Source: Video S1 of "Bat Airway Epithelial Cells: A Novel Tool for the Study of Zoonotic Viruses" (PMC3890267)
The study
The authors set out to culture airway epithelial cells from two bat species, as tools for studying bat-borne viruses. Tracheas and large bronchi were cut into pieces, placed in 6-well plates in warm serum-free airway epithelial medium, and watched daily for ciliary activity and outgrowth of cells.

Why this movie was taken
It documents the condition of the tissue in primary culture, before any immortalization. The sample is from Eidolon helvum (straw-colored fruit bat); specimens of this species were frozen at −80°C in freezing medium for transport from Ghana and thawed before culture. No virus, stain or fluorescent marker is mentioned for the movie; it looks like ordinary transmitted-light microscopy, so colours report no label. There is one panel, 496 frames, 640 × 480 pixels, with no printed clock, scale bar or labels. Magnification, frame interval and time in culture are not stated for the movie. The paper does not say which structures the dark and light regions are.

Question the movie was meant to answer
Is there any ciliary activity in the cultured airway tissue, and if so, where and of what kind?

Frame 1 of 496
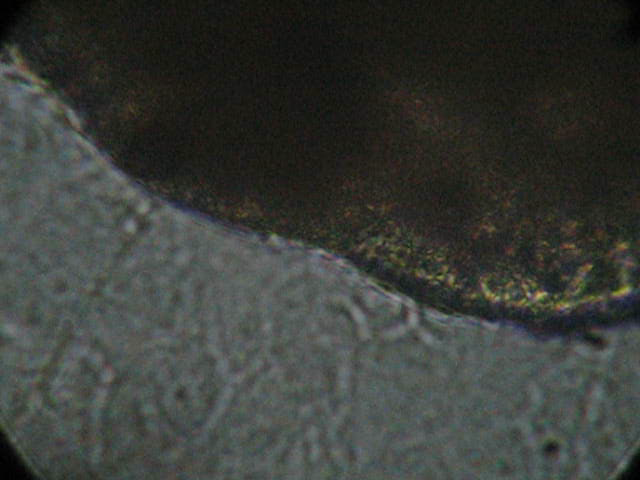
The dark mass is most likely the explant, a piece of fruit bat trachea or bronchus too thick to pass much light. The paler area beside it carries faint elongated and branching outlines, probably flattened cells that have crept out onto the plastic, although one still frame cannot show migration or identify them as epithelial rather than fibroblast-like.

In mammalian airways generally, the lining combines basal cells, which divide and repair, with secretory cells and ciliated cells. Each ciliated cell bears hundreds of motile cilia, bent by ATP-driven dynein sliding along the axoneme's microtubules, typically several to about twenty beats per second. Coordinated strokes move mucus and trapped particles, including viruses, out of the lung. Beating here would therefore show that differentiated cells still have ATP, intact axonemes and usable membranes after freezing and thawing.

At this moment the tissue has a continuous, sharply bounded margin, with a granular, refractile band just inside part of it. That band could be epithelial surface bearing cilia, or simply cells and matrix scattering light. Individual cilia are not resolved and nothing yet shows beating. Rapid, repeated flicker fixed to one stretch of tissue would support ciliary activity; drift of the whole explant would not.

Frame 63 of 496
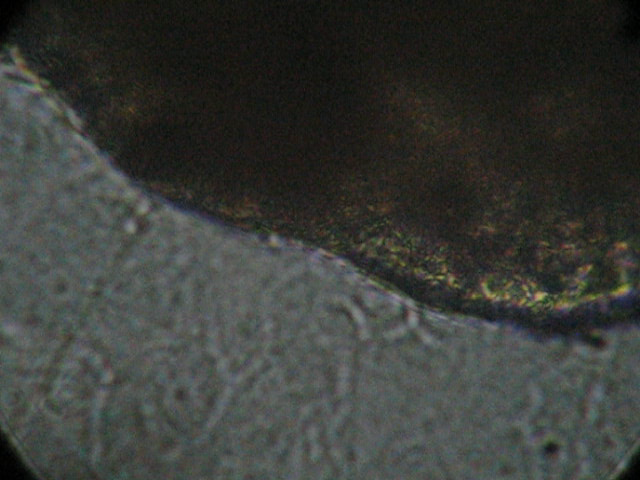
Cilia are almost certainly beating along the explant's outer edge, so some differentiated epithelial cells still have ATP, working dynein and intact axonemes. Four short stretches of the margin shimmer in place while the tissue outline holds still. Counting from the small refractile bodies toward the forked processes that touch the margin, the first two patches adjoin each other; the third lies just before the forked processes and the fourth just beyond them. At the third and fourth, thin bright lines in the pale fringe brighten, break and realign over successive frames.

The third patch repeats about every five frames and the fourth about every four; the second is less regular. A fixed site, a short repeat and unmoving neighbours fit cilia bending and recovering far better than drift or noise. Their different rhythms suggest separate ciliated cells or small groups without a shared beat.

The granular band inside the margin varies no more than noise, so it is not where the beating shows. The presumed outgrowth cells neither advance nor retract, and the refractile bodies and dark round body stay put, so they are probably stuck down or outside any cilia-driven current.

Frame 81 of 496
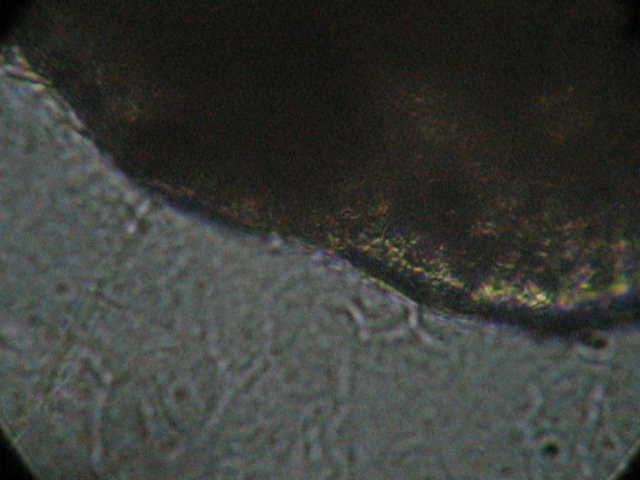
Cilia keep beating at the same four patches of the explant's edge while the tissue and presumed outgrowth cells hold their positions. The second and third patches shimmer at about twice the level of their surroundings and the fourth at about one and a half times, with the quiet stretches between them unchanged. The beating cells therefore stay at fixed sites along the epithelial edge.

The granular band also changes, but differently: its clumps break into new bright grains and the dark rim beneath them sharpens. This builds gradually in one direction, while cell outlines and the dark round body outside the tissue change contrast too, so a focus shift is the likeliest cause. Cilia instead bend and recover repeatedly at local sites, leaving the cells on the plastic unaffected.

The shift suggests that the tissue edge has depth, with cells, folds or matrix scattering light at several heights along a rounded or cut border. Cilia could project at more than one of these levels, so how strongly each patch shimmers probably depends on focus as well as on its stroke.

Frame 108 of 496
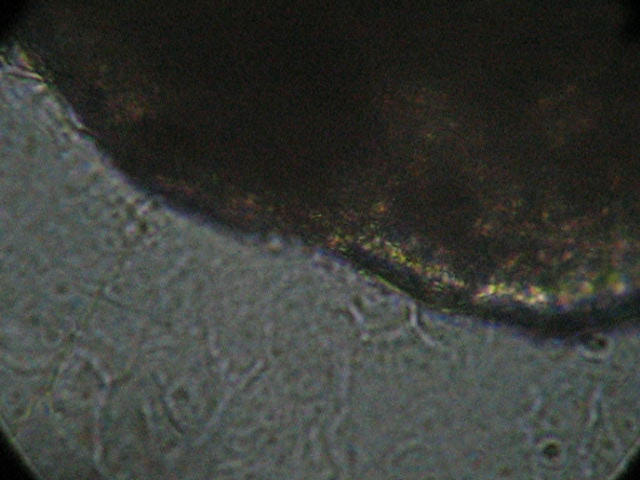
Cilia go on beating at the explant's edge, and the fourth patch, just beyond the forked processes, now shows its activity better, about twice as strongly as the noise around it. It still cycles roughly every four frames, faster than the five to six of the third patch. Because focus is changing, the gain probably comes from bringing its cilia closer to the focal plane rather than from a stronger stroke.

The slower changes come from that refocusing. The presumed outgrowth cells gain crisper outlines, the round body beyond them acquires a pale ring, and small bodies at the margin turn from bright to dark, all without moving. Cells spreading, swelling or being carried by a current would have shifted or changed shape. Meanwhile the brightest clumps in the tissue band soften and merge, so they probably lie at a different height from the flattened cells on the plastic, as expected where a thick explant rises from its outgrowth.

Most of this refocusing comes early. The band's grain then varies only about as much as noise, which keeps the visible ciliary activity at the outer edge rather than inside the band.

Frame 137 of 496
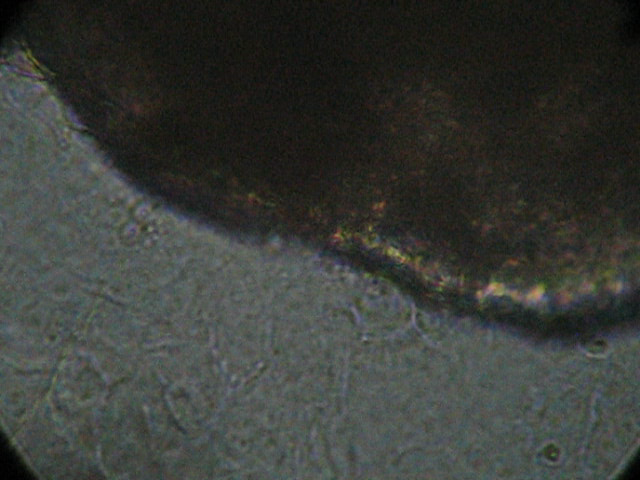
The cilia beat on while the focus travels, and the third patch, beside the forked processes, shimmers at more than twice the surrounding level with a repeat of about six frames. The fourth still repeats about every four. Rhythms that stay distinct through refocusing argue for real strokes, because a focus drift has no such cycle and would affect all structures at that depth.

The slower changes bring different levels of the tissue into view. The presumed outgrowth cells fade from broad, bright outlines to thin, darker ones without changing course, so they have not retracted. The tissue's bright clumps blur and merge in place, and its dark rim softens.

At the far end of the margin, where the explant curves away from the bright band, the edge resolves into fine, roughly parallel streaks. They lack the repeated flicker of the four patches, so matrix fibres at a cut border or folded membrane are likelier than an actively beating fringe. Beside the mid-margin, a small cluster separates into round bodies, probably rounded or shed cells or debris. They stay put, so no cilia-driven current is evident there.

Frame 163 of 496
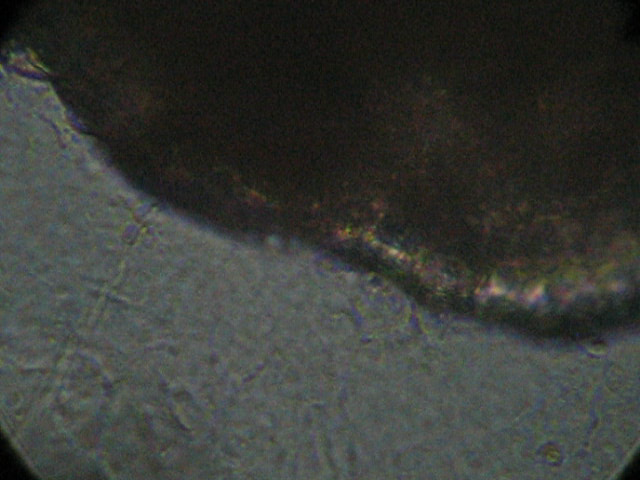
Ciliary beating persists at the explant's edge even as the presumed outgrowth cells nearly vanish from focus midway and then partly return along the same courses. Neither retraction nor regrowth would explain that return, whereas the four active patches keep their places throughout. They now look broader across the margin, probably because defocused cilia spread their changing light farther. The fourth patch keeps its repeat of about four frames.

At the new level, a long, straight strand with short cross-pieces runs from the small cluster beside the mid-margin out across the outgrowth. Part of it was already faintly visible, so it has come into focus rather than grown. It could be a chain of elongated cells, a matrix fibre or a mark on the plastic. Its alignment with the cluster makes my earlier reading of loose, shed cells less secure.

At the far end of the margin, the fine streaks gradually give way to a compact, dark-edged bundle without any repeated flicker. That supports folded tissue or matrix fibres. The bright band keeps its main clumps, and their grain is as quiet as the deep tissue.

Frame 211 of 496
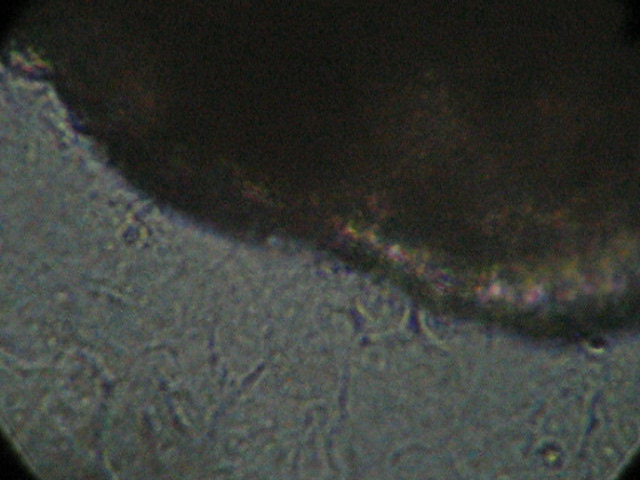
The explant's cilia continue to beat at the four patches, with the fourth repeating about every four frames and the third about every six. A fainter flicker also appears just inside the tissue, at the end of the bright band nearest the second patch, with a repeat of about seven frames. It could be cilia at another depth, seen through the tissue edge, or light modulated by the neighbouring patch.

The presumed outgrowth cells now lie closer to the focal plane and show their form better, but do not move. Several look slender or branched, and the forked processes meet the margin between the third and fourth patches. If these are cells, their separate, spindly shapes look more fibroblast-like than the cobblestone sheet typical of airway epithelium. Serum-free medium generally disfavours fibroblasts, though, and migrating epithelial cells can also stretch, so identity stays open.

The long strand fades early while the small cluster keeps its round bodies. The two therefore probably lie at different depths, which restores my reading of rounded cells or debris and makes the strand more likely a fibre or a mark on the plastic. No particle is seen being carried along.

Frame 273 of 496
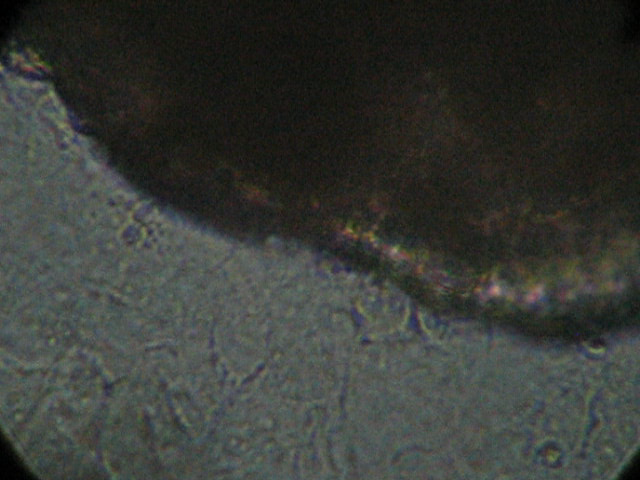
Cilia beat steadily at the explant's edge through this long interval, which separates their rhythms well. The fourth patch repeats about every four frames, the third about every five, and the second mainly every six to seven. The fainter site just inside the tissue also cycles about every seven frames, like the second patch, so the two may share cells or one may modulate light from the other. Neighbouring patches otherwise keep separate rhythms, so they are not beating as one coordinated sheet.

Within the third patch, the light-and-dark pattern more often travels along the edge toward the second patch than the other way. This could be a small metachronal wave, in which neighbouring cilia beat slightly out of step, or the sweep of one ciliary bundle; individual cilia are not resolved.

Fine streaks on the sloping part of the bright band, just before its largest clumps, vary no more than noise and are probably fibres or folds. Focus explains the late change there: the band sharpens into finer grains as the forked processes thin and the rounded cluster gains crisp dark dots, all without moving. No particle is carried along.

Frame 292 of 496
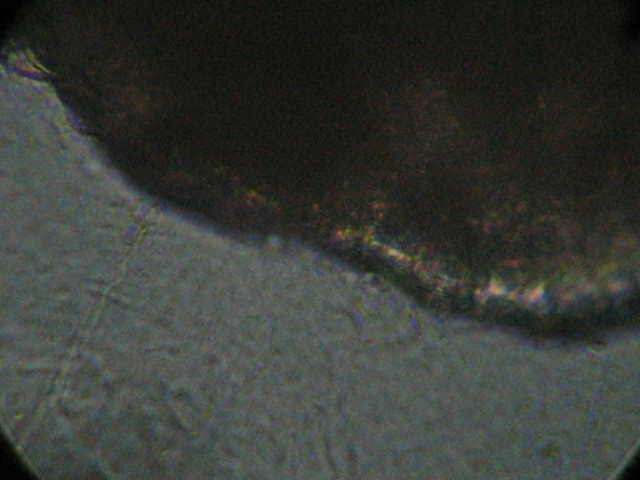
The explant's cilia keep beating at the four edge patches while the focus travels again. The fourth is the clearest, shimmering at about twice its surroundings and repeating every four frames or so. The streaked slope inside the bright band looks more broken and grainy by the end, but without repeated flicker above noise, so refocusing of fibres, folds or cell surfaces explains it better than cilia.

Refocusing also explains the larger changes. The presumed outgrowth cells and forked processes fade in place as the long strand returns along its earlier course and the band's grains sharpen. If the band lies above the plastic, the strand probably does too, favouring a matrix fibre or mucus thread over a mark on the plastic. One round body stays visible where the strand meets the margin while its smaller neighbours vanish, so my separation of strand and cluster by depth was too strict. The strand does not visibly sway. It meets the margin well away from the active patches, so its stillness says little about the flow their cilia might drive nearby.

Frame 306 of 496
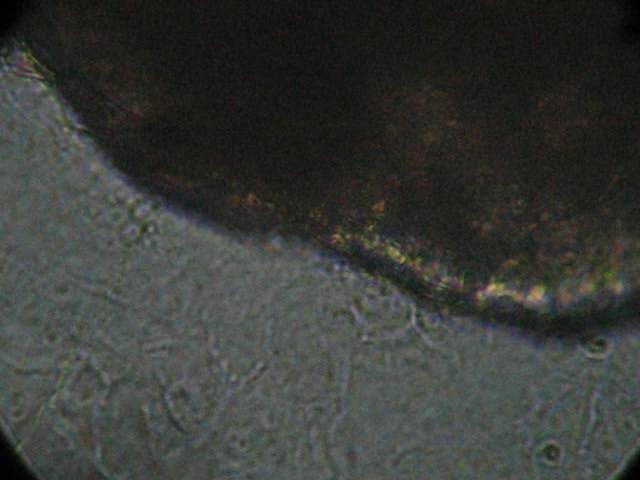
Ciliary beating is especially plain at the explant's edge here: the third and fourth patches, on either side of the forked processes, shimmer at more than twice the surrounding level. The third repeats about every five frames and the fourth about every four, as before. These few frames hold only two or three cycles, but they continue rhythms already established. The strength probably reflects focus passing near the cilia, because it changes along with the sharpness of the margin.

The fine lines on the sloping tissue band also look altered, but their frame-to-frame variation is within noise, so they do not mark a further ciliated site.

The presumed outgrowth cells return steadily as the focus reverses. Their forked processes brighten on the same footings, the rounded cluster by the margin reappears, and the long strand fades; this is neither regrowth nor disassembly. The band's grain stays sharp alongside these cells, so part of it probably lies near their level. That weakens my argument that the strand must sit above the plastic; a surface mark is again possible. The loose-looking round bodies stay put, giving no evidence of cilia-driven flow beside them.

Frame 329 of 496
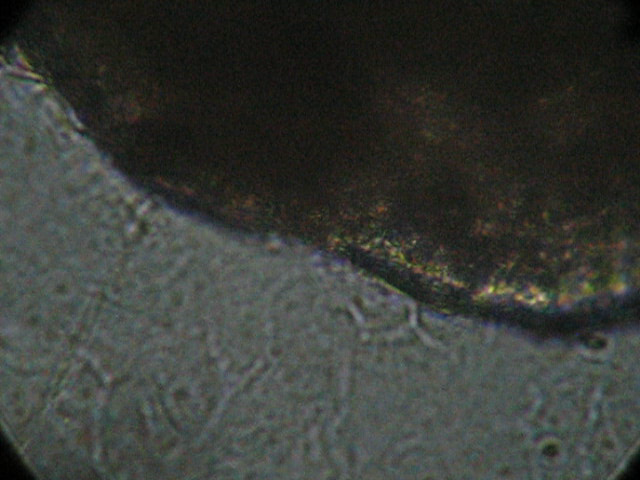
The four ciliated patches go on beating at the explant's edge, the third still repeating about every five frames and the fourth about every four. The second and fourth shimmer at about twice their surroundings and the third slightly more. The gaps between patches are quieter, most clearly where the forked processes meet the margin. Active cells are therefore patchy along this border, perhaps because other ciliated cells were lost or face away from the edge.

Inside the margin, the fine lines on the sloping tissue and the large clumps beside it change without a repeating flicker. Late on, the clumps split into finer grains and a thin bright line sharpens along the tissue's outer edge. Because these slower changes spread along the border as the outgrowth cells soften, refocusing explains them better than a burst of beating.

The long strand reappears while the forked processes remain distinct, so the two probably lie closer in depth than I suggested earlier. The rounded bodies show no displacement, so the beating gives no visible sign of carrying material past them.

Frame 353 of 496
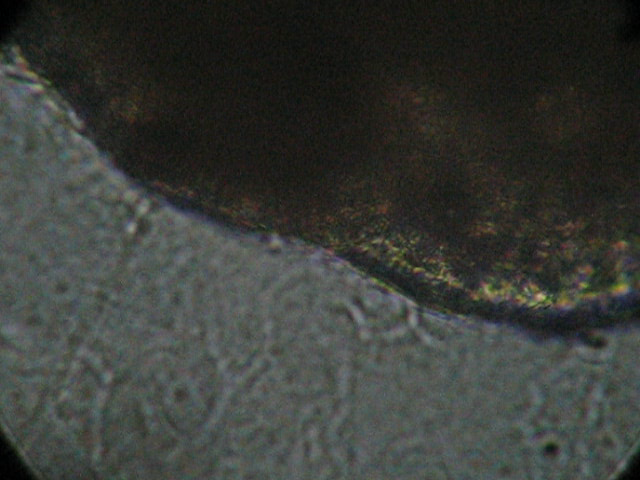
Cilia keep beating at the explant's edge, and the active patches look narrower across the margin as the focus brings its outer line into sharper view. This suggests that the changing light comes from a thin fringe on the epithelial edge and that defocus had widened it. The first and second patches are now at least as plain as the third and fourth, and the fourth still repeats about every four frames.

The large clumps deeper in the band also break into short, slanted bright streaks. Their variation is shared by bright grains elsewhere in the tissue, only slightly exceeds noise and lacks a stable rhythm. Folds or fibres passing through focus are therefore likelier than a second ciliated stretch.

Focus certainly contributes: the long strand fades steadily along its whole course and the dark round body beyond the outgrowth loses its pale ring, without either moving. The forked processes keep their footing, and the rounded bodies at the margin are not carried away, so beating is visible but cilia-driven flow is not.

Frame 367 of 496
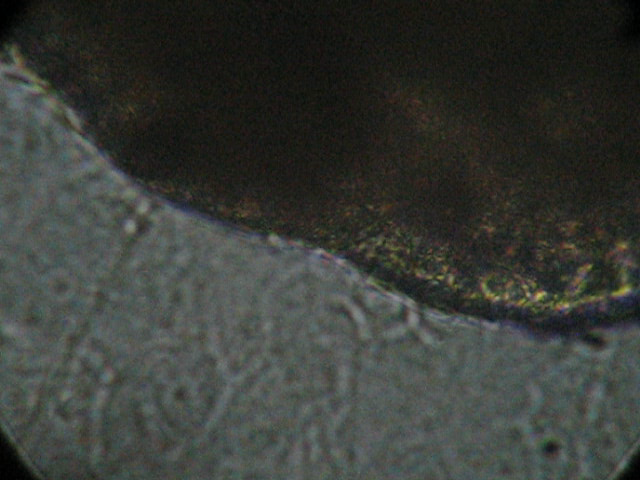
The explant's border separates into beating cilia at the outer edge and fixed structure within. The second and third patches still shimmer at about twice the surrounding level. The fourth is weaker, which could be focus or a smaller visible stroke; so short an interval cannot separate them.

Inside the margin, refocusing early in the interval resolves the large clumps into a curved, loop-like outline beside a slanted bar. These are probably folds or ridges of the tissue surface, though cell borders or matrix could look alike. Both then hold their shape through the later, steadier part. Short bright streaks around the loop change arrangement, but so do bright grains on the bar and farther along the band, without a stable rhythm. Such shared change fits a quick focus shift rather than separate ciliated cells.

The long strand returns as a thin dark line along its old course, again from focus. The forked processes stay in place between the third and fourth patches, and the rounded bodies do not move, so no cilia-driven flow is seen.

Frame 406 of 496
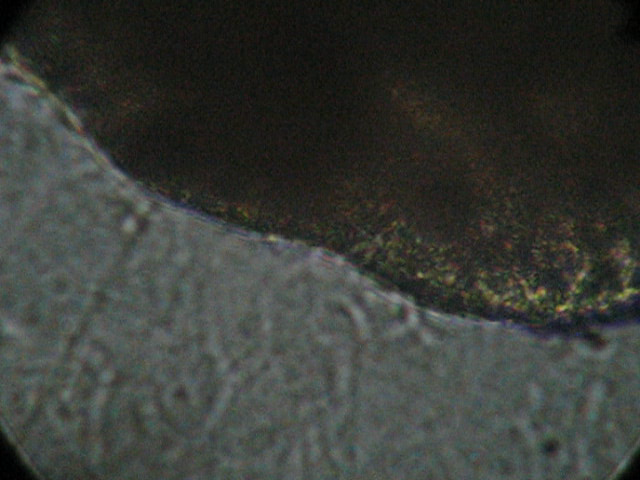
Ciliary beating continues at the explant's edge and can almost be followed by eye in the third and fourth patches. Thin bright lines in the pale fringe split, rejoin and shift along the margin over a few frames, while the forked processes between the two patches stay still. The fourth again repeats about every four frames. The changing contrast is confined to a narrow line, as expected for cilia on epithelium seen edge-on.

Inside the tissue, refocusing reveals more surface relief. The loop and slanted bar hold steady at first. From about mid-interval the loop breaks into separate grains, while the bar lengthens and links with an arch deeper in the tissue, outlining a second rounded compartment. The bar is therefore probably one side of a larger fold or pocket rather than a separate ridge, as I implied earlier. Nothing contracts or slides to form it, and the gradual, one-way change does not resemble a ciliary stroke.

The long strand darkens in place as the forked processes soften, and the rounded bodies by the margin are not carried away, so no cilia-driven flow is seen.

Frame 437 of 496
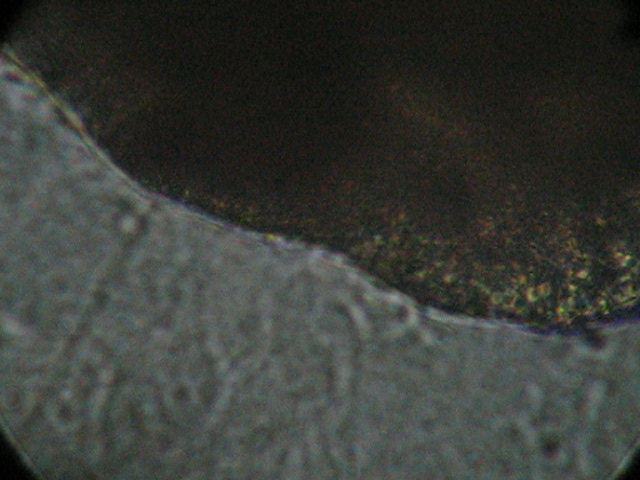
Cilia are still beating at all four patches of the explant's edge as focus moves to another level of its surface. The third and fourth shimmer about two-thirds above their surroundings, less than at some earlier levels, and the fourth keeps its repeat of about four frames. A fixed rhythm with a smaller light change suggests that the cilia are less well focused rather than beating more slowly.

Inside the tissue, the arch that seemed to enclose a second rounded compartment breaks up gradually into separate bright grains, some rounded or faintly ring-like by the end, with dark gaps between them. I was therefore too ready to call it a fold or pocket: its outline may have been a chance alignment of scattering bodies. These could be the rounded ends of epithelial cells, shed cells, or mucus or lipid droplets; without a scale bar, size cannot decide it.

The grains mostly keep their places as they sharpen and do not flicker like the ciliated edge. On the slope beside them, the fine streaks soften and dim. The forked processes, long strand and dark tag at the margin stay fixed, and no body is carried along, so cilia-driven flow is still unseen.

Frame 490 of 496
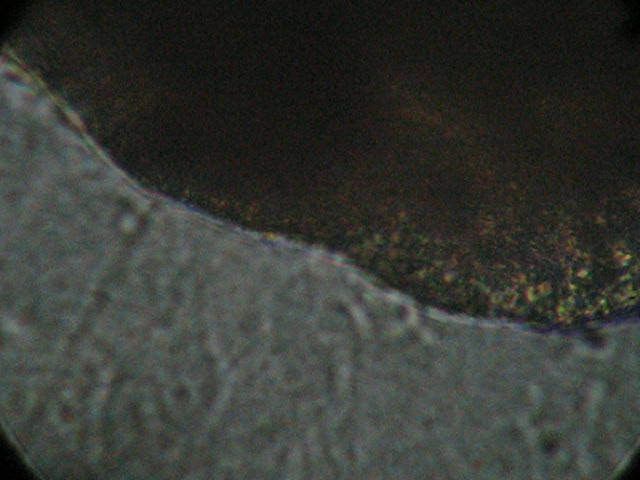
Cilia keep beating at the explant's edge with the focus nearly constant, so refocusing cannot produce this shimmer. All four patches vary about one and a half to nearly two times as much as their surroundings, and they occupy the same stretches as at the start. The fourth repeats about every four frames and the first about every five; the third is now less regular, with no clear direction of travel along it. Its cilia may be less well coordinated, or this focal level may show fewer of them.

The rounded and ring-like grains inside the tissue keep their places and shapes, as do the coarser grains on the slope beside them. Their finest speckle varies about as much as in the deep, featureless tissue, so they are not part of the visible ciliated edge. A broad dimming of the pale area late on is an illumination change.

The long strand and forked processes do not sway, and the round body by the margin is not carried off. At least some differentiated epithelial cells in this explant are therefore alive and active, although their beating moves nothing recognisable here.

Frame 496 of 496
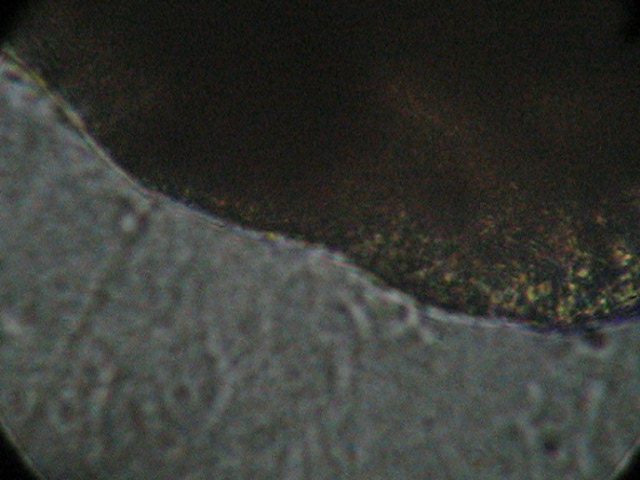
The explant's cilia are still beating as the movie ends. Within these closely spaced moments, all four edge patches vary more than their surroundings, while the ring-like grains deeper in the tissue keep their places and outlines. The slanted streaks just inside those grains change no more than the speckle of the featureless deep tissue.

The interval is long enough for only about one and a half cycles of the fourth patch at its established rhythm, and about one of the third, so it cannot set a beat rate by itself. If the recording is near video rate, it spans only a fraction of a second, far too little for the presumed outgrowth cells to crawl visibly.

The forked processes, long strand and round body by the margin stay put, so no cilia-driven flow is evident. Over the whole movie, beating never leaves these four stretches of the outer edge: differentiated, metabolically active ciliated cells survive there, grouped in patches that keep their own rhythms. What the quieter border contains, whether non-ciliated cells, cut matrix or cilia hidden by the tissue, cannot be told.

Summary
In a working airway, ciliated cells bend their cilia with ATP-driven dynein and so move mucus and trapped particles. Basal cells divide and migrate to repair the lining. Here a thick, probably attached piece of fruit bat airway lies beside flattened cells that are probably its outgrowth. Frame interval is unstated, so times are frame numbers.

Cilia beat throughout frames 1–496 in four short patches on the explant's outer edge. Two adjoin each other on the side toward the rounded bodies; the other two flank the forked processes that touch the margin. Elsewhere neither explant nor outgrowth cells visibly moved. The larger, slower changes came from focus travelling through different depths: outgrowth cells faded and a long strand appeared by frame 292, then the cells returned in their original places by frame 367. At that similar focus, the tissue's loop, slanted bar and coarse grain closely matched frame 1, so this framework is stable. By the end, another level showed rounded grains. No carried particle was recognised.

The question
Yes, there is ciliary activity: I am confident of this, although single cilia are not resolved. It lies in a thin fringe on the tissue's outer edge, not in the bright granular band inside it or among the outgrowth cells. The patches flicker at fixed sites, up to nearly three times the surrounding noise, including at steady focus (frames 437–490). The patch just beyond the forked processes repeats about every four frames, and the one just before them about every five. The pair toward the rounded bodies is less regular, with repeats of about four to eight frames.

If recorded at 25–30 frames per second, four to five frames per beat would mean roughly 5–8 beats per second. Healthy human airway cilia average about 9–12 (PMC5364668, PMC8305583, PMC7468155). The rate is conditional, and beating faster than the camera can follow could appear slower. The patches keep different rhythms, so they do not beat as one sheet. Contrast often travels along the patch just before the forked processes, toward the adjoining pair, until about frame 406; this may be a small metachronal wave or one bundle's sweep. Stroke shape, power-stroke direction and transport cannot be assigned.

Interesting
First, the presumed outgrowth includes slender, branched shapes, with forked processes meeting the margin (frames 1, 137 and 367). They could be fibroblasts or stretched, migrating epithelial cells; I am moderately sure they are cells, but not of their type. Keratin and vimentin staining, with time-lapse over hours, would test identity and migration.

Second, neighbouring patches keep their own rhythms, separated by quieter margin. Loss of ciliated cells during freezing, thawing or cutting may have broken a once-coordinated sheet, or ciliated cells here may differ naturally. The separation is clear; its cause is a guess. Fixed-focus, high-speed recording of fresh and thawed tissue, tracer beads, and acetylated tubulin staining of the same border would test this.

Third, a long strand with short cross-pieces runs from rounded bodies at the margin (clearest in frame 292). It could be a mucus thread or matrix fibre, or only a mark on the plastic. It is real and stationary, but its nature is very uncertain. Gentle medium flow, focal stacks, and mucin, collagen and DNA stains would distinguish these.

